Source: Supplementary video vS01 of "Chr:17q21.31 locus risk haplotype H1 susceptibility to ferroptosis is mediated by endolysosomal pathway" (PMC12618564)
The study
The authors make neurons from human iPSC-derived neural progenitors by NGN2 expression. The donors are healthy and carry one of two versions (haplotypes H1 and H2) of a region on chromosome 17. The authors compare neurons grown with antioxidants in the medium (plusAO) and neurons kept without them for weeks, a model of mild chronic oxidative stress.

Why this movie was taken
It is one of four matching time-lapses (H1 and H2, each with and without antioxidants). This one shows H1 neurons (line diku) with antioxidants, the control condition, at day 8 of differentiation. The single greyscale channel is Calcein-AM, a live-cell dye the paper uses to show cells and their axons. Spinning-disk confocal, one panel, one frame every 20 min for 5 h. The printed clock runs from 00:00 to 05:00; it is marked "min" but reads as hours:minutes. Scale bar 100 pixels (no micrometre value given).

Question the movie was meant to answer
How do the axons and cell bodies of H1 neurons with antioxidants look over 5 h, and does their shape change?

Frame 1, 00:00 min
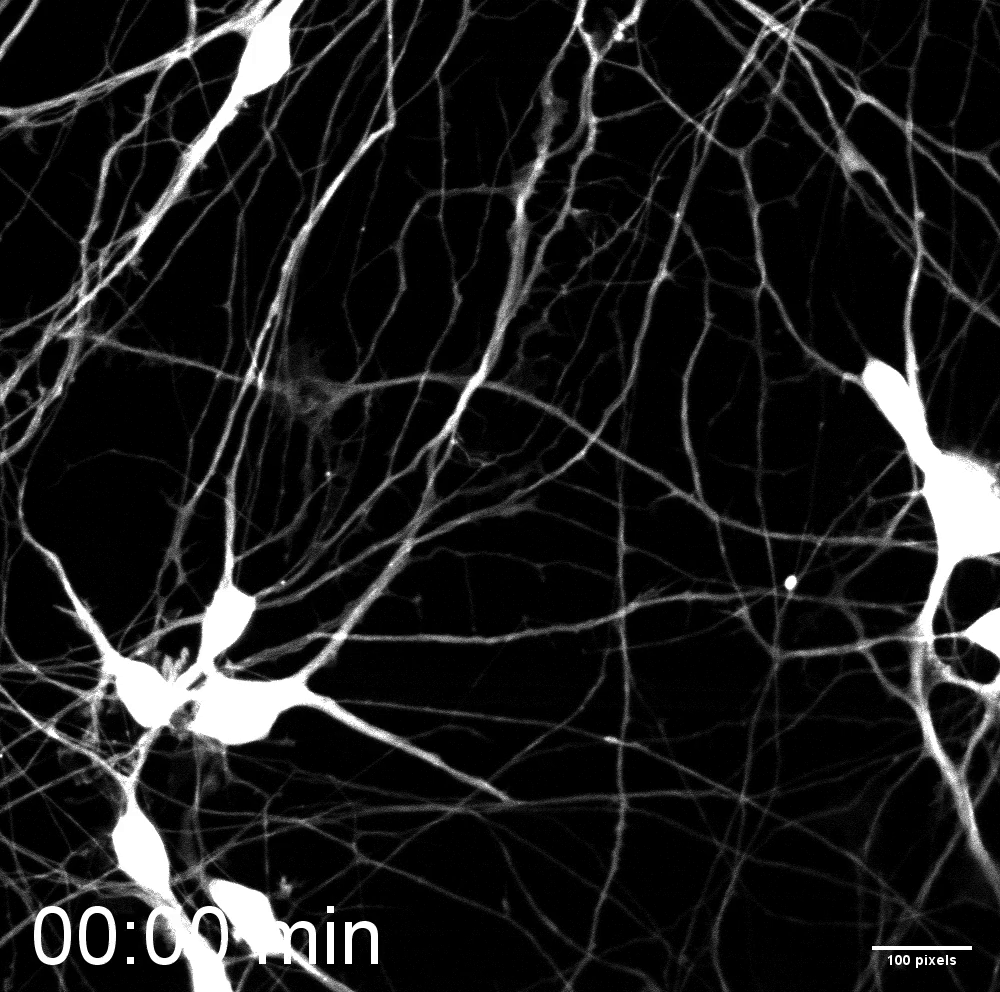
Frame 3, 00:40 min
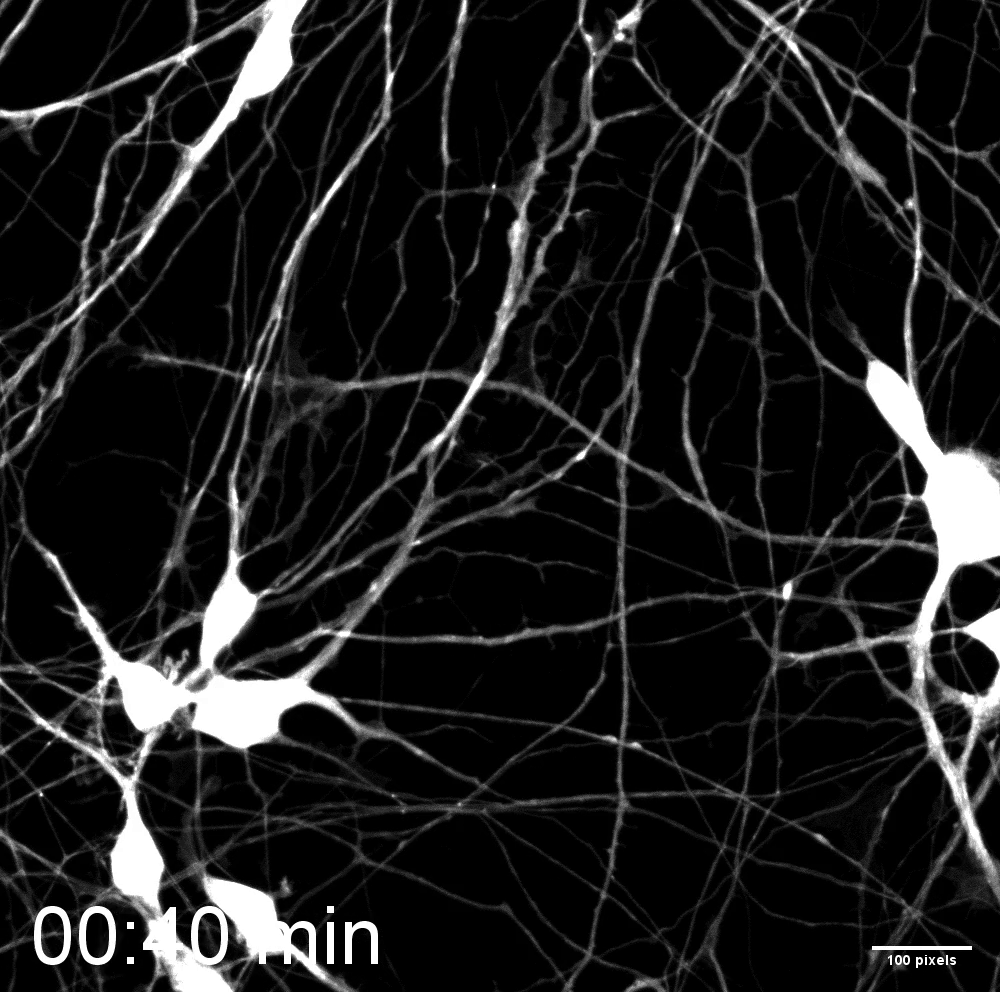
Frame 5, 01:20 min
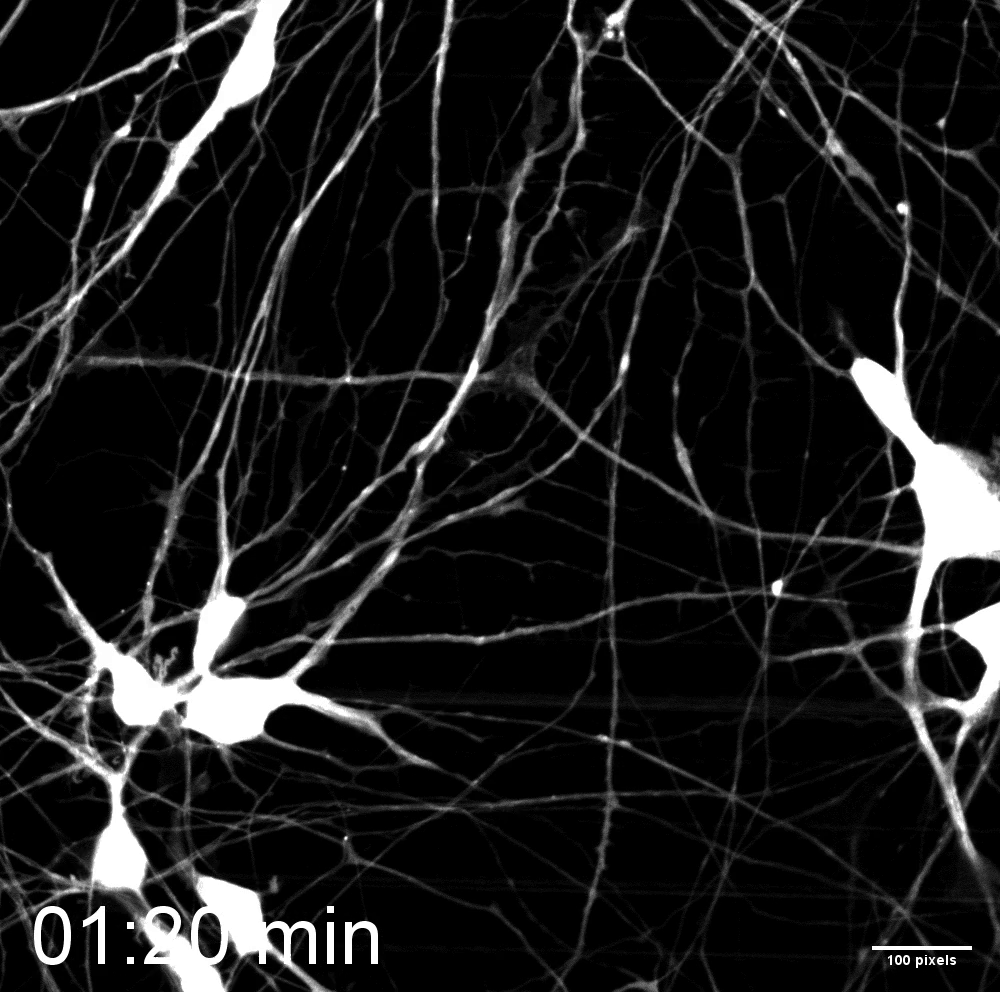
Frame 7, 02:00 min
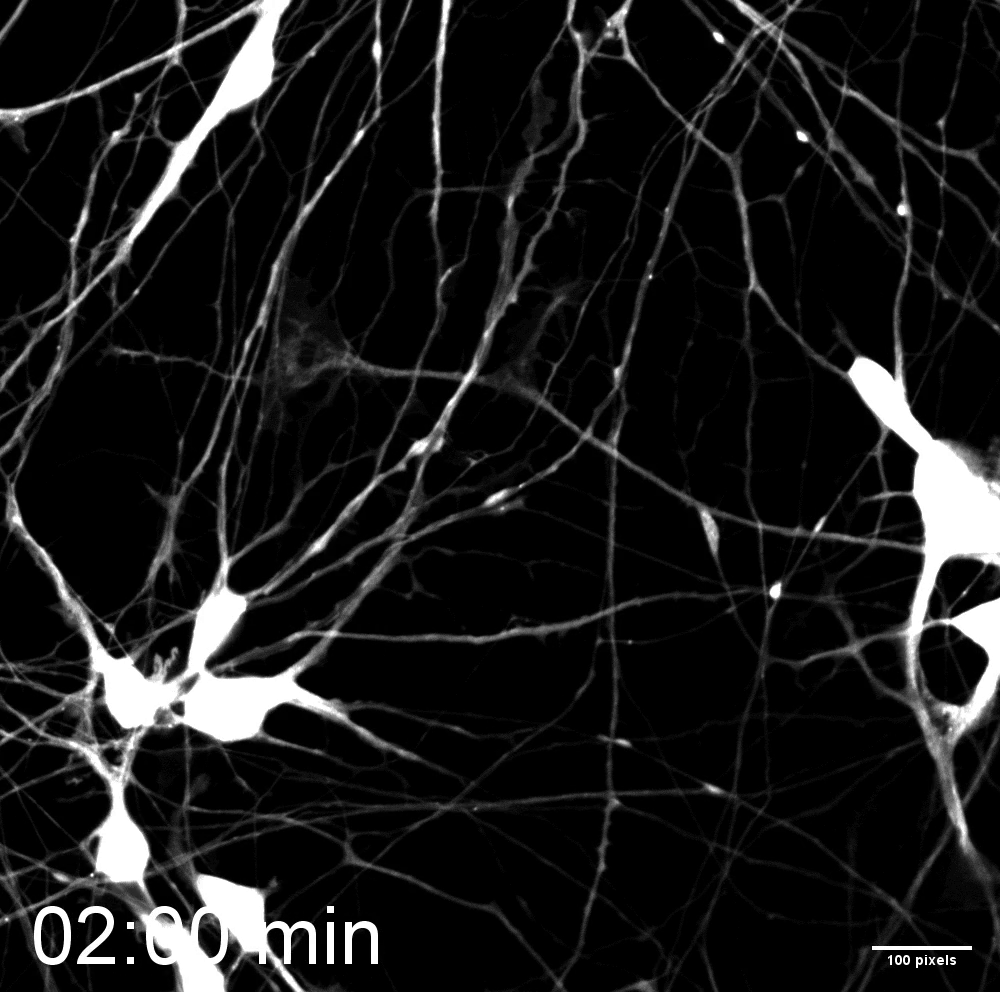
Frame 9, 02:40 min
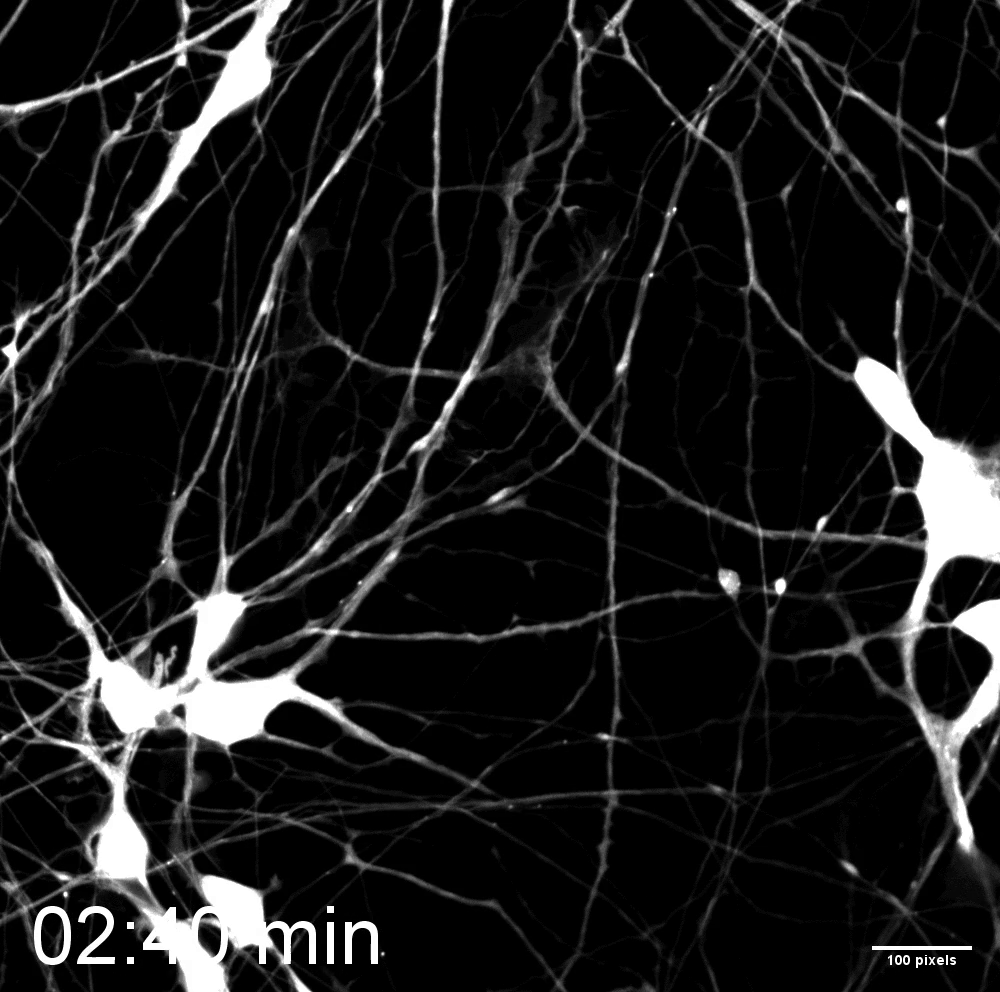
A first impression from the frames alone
The tip lets go and rejoins twice while veils reappear at the same two shaft sites. Seen: the tip is withdrawn at 00:40 and again from 02:00, and meets the bundle at 01:40 and by 04:40 to 05:00. Veils spread at the outer patch (00:20 to 00:40, 02:00) and at the bend (01:00, 02:20 to 03:00), alternating with each other and with tip advance. Inference: the tip and shaft sites may compete for a limited pool of membrane, actin or cytoplasm. The fixed positions argue against a simple travelling wave; they suggest local adhesive spots, latent branch points, or flat dim cells under the shaft. The possible antagonism between sites is the unusual part, but only two cycles were recorded.

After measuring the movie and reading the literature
Neurite tip and side sheets both come and go
One growing nerve fibre twice pulled its tip back and reached its neighbour again, while thin sheets came and went at two fixed spots behind it and one of them briefly became a side branch; 16 frames do not show that tip and spots take turns.

The tests the interpretation needs came out against it, with limited power. Across 16 frames the two shaft sites do not alternate reliably (rho -0.36, p 0.26; -0.01 to -0.57 depending on settings). Neither follows tip position at the same time (p 0.46-1.0), and the one lagged relation, p about 0.05, is lost at a stricter tip threshold. A coupling of -0.7 would be found 80% of the time, one of -0.5 only 40%. Competition is therefore unsupported, not excluded.

What is seen is one neurite. After removal of a coherent stage drift, its tip lies at or beside the left bundle in frames 1-2, is about 58 px short in frame 3, returns by 4-6, is 29-63 px short in 7-12, and is back from 13, with clear contact in 15-16. Thin calcein-filled sheets change at two fixed places behind it: the outer one peaks at frames 1-2 and 6-7, the bend at 4 and 8-9. A kymograph shows no sloping track, although 20-min sampling could miss a wave. Large outer sheets coincide with tip contact in frames 1, 2 and 6, and dim sheet persists at both sites while the tip advances late on.

At frames 8-9 the outer sheet gives way to a bright side branch with a fan-shaped end, gone by frames 10-11. This followed one of its two peaks. The bend has a side branch from the start, with its own moving tip; its origin was not seen. I infer local sheet activity that can start a branch. Mechanism is untested, and an underlying flat cell remains possible for the constant dim areas.

Changing shaft sheets also appear, by eye, in 2 of 3 other movies: both H2 ones, clearly in vS04 and faintly in vS03. None were seen in the dying H1 culture over all 16 frames.

The paper uses this movie as a control without blebbing and prints only its first frame. I found no mention of veils or tip withdrawal in the passages searched. Nearest is PMC8714070, where branches that start from lamellipodia usually collapse within hours; tip retraction with actin waves (PMC5741660) and modelled branch competition (PMC3911915) are also in print. What remains new is a single human example, so I score it low.

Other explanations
1. Competition for a limited pool (about 7%). For: outer and bend peaks fall at different times; in frames 7-9 the distal shaft is dim (normalised 28-32, against 38-52 in frames 4-6) while the bend is bright (41-64). Against: lag-0 tip correlations near zero; outer sheet and tip contact coincide in frames 1, 2 and 6; both sheets persist as the tip advances late; calcein is not a measure of membrane or actin. Coupling weaker than about 0.7 would often be missed.

2. Actin (growth-cone-like) waves (about 8%). For: published waves cause transient tip withdrawal (PMC5741660); frame 4 shows a widened shaft between the sites. Against: no sloping track in the flank kymograph, though crossing fibres mask x 410-480 and 20 min is coarse; the outer peak precedes the bend peak in 2 of 2 cycles, opposite to a soma-to-tip wave.

3. Flat dim progenitor or glial cells (about 8% for the changing veils; quite possible for the constant dim sheets of frames 8-16). For: uniform, hard-edged, lasting areas. Against: the bright veils join the shaft, change within one frame, and one gives way to a branch. No marker, so not excluded.

4. Focus, drift or display artefact (under 2%): drift coherent and corrected, neighbouring fibres stay sharp.

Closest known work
Nearest: PMC8714070 (opened, keyword passages): mouse hippocampal neurons, 24 h at 10-min intervals. Branches originating from lamellipodia have a high risk of collapse within a few hours (HR 4.6), described as 'trial-and-error'. Same: sheet on shaft, branch, quick collapse. Differs: mouse, large sample, no tip-veil comparison. Left as new here: only one example in a human NGN2 neurite.

PMC5741660 (opened, passages): actin waves reach the tip with a transient 15-20 um growth-cone retraction, cyclically. Differs: travelling and actin-labelled.

PMC3911915 (opened, passages): competition between neurite branches modelled through tubulin. Same idea as the first reader's; its example runs over hours.

PMC4805541, PMC6168249 (abstracts only): actin waves widening the shaft; actin blobs stalling at future dendrite branch sites.

PMC2474798 and PMC2845293: could not be opened.

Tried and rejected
- First tip finder (threshold scaled to frame brightness) missed withdrawn tips in frames 7, 10 and 11 that are plain by eye; replaced by one based on the distal-shaft median.
- Circular shifts with 16 frames are coarse (minimum p 0.06); AR(1) surrogates added and their power measured.
- A control window between the sites itself correlated with both at the high threshold (rho -0.57 to -0.62 with outer, 0.59-0.60 with bend), so the high-threshold antiphase is not specific to the two sites.
- Mass balance from summed intensity dropped: clipping, crossing fibres, brightness changes.
- Travelling wave sought by kymograph, not seen.
- My first draft said both sites make sheet-born branches; narrowed, because this was seen at one site, after one of two peaks.

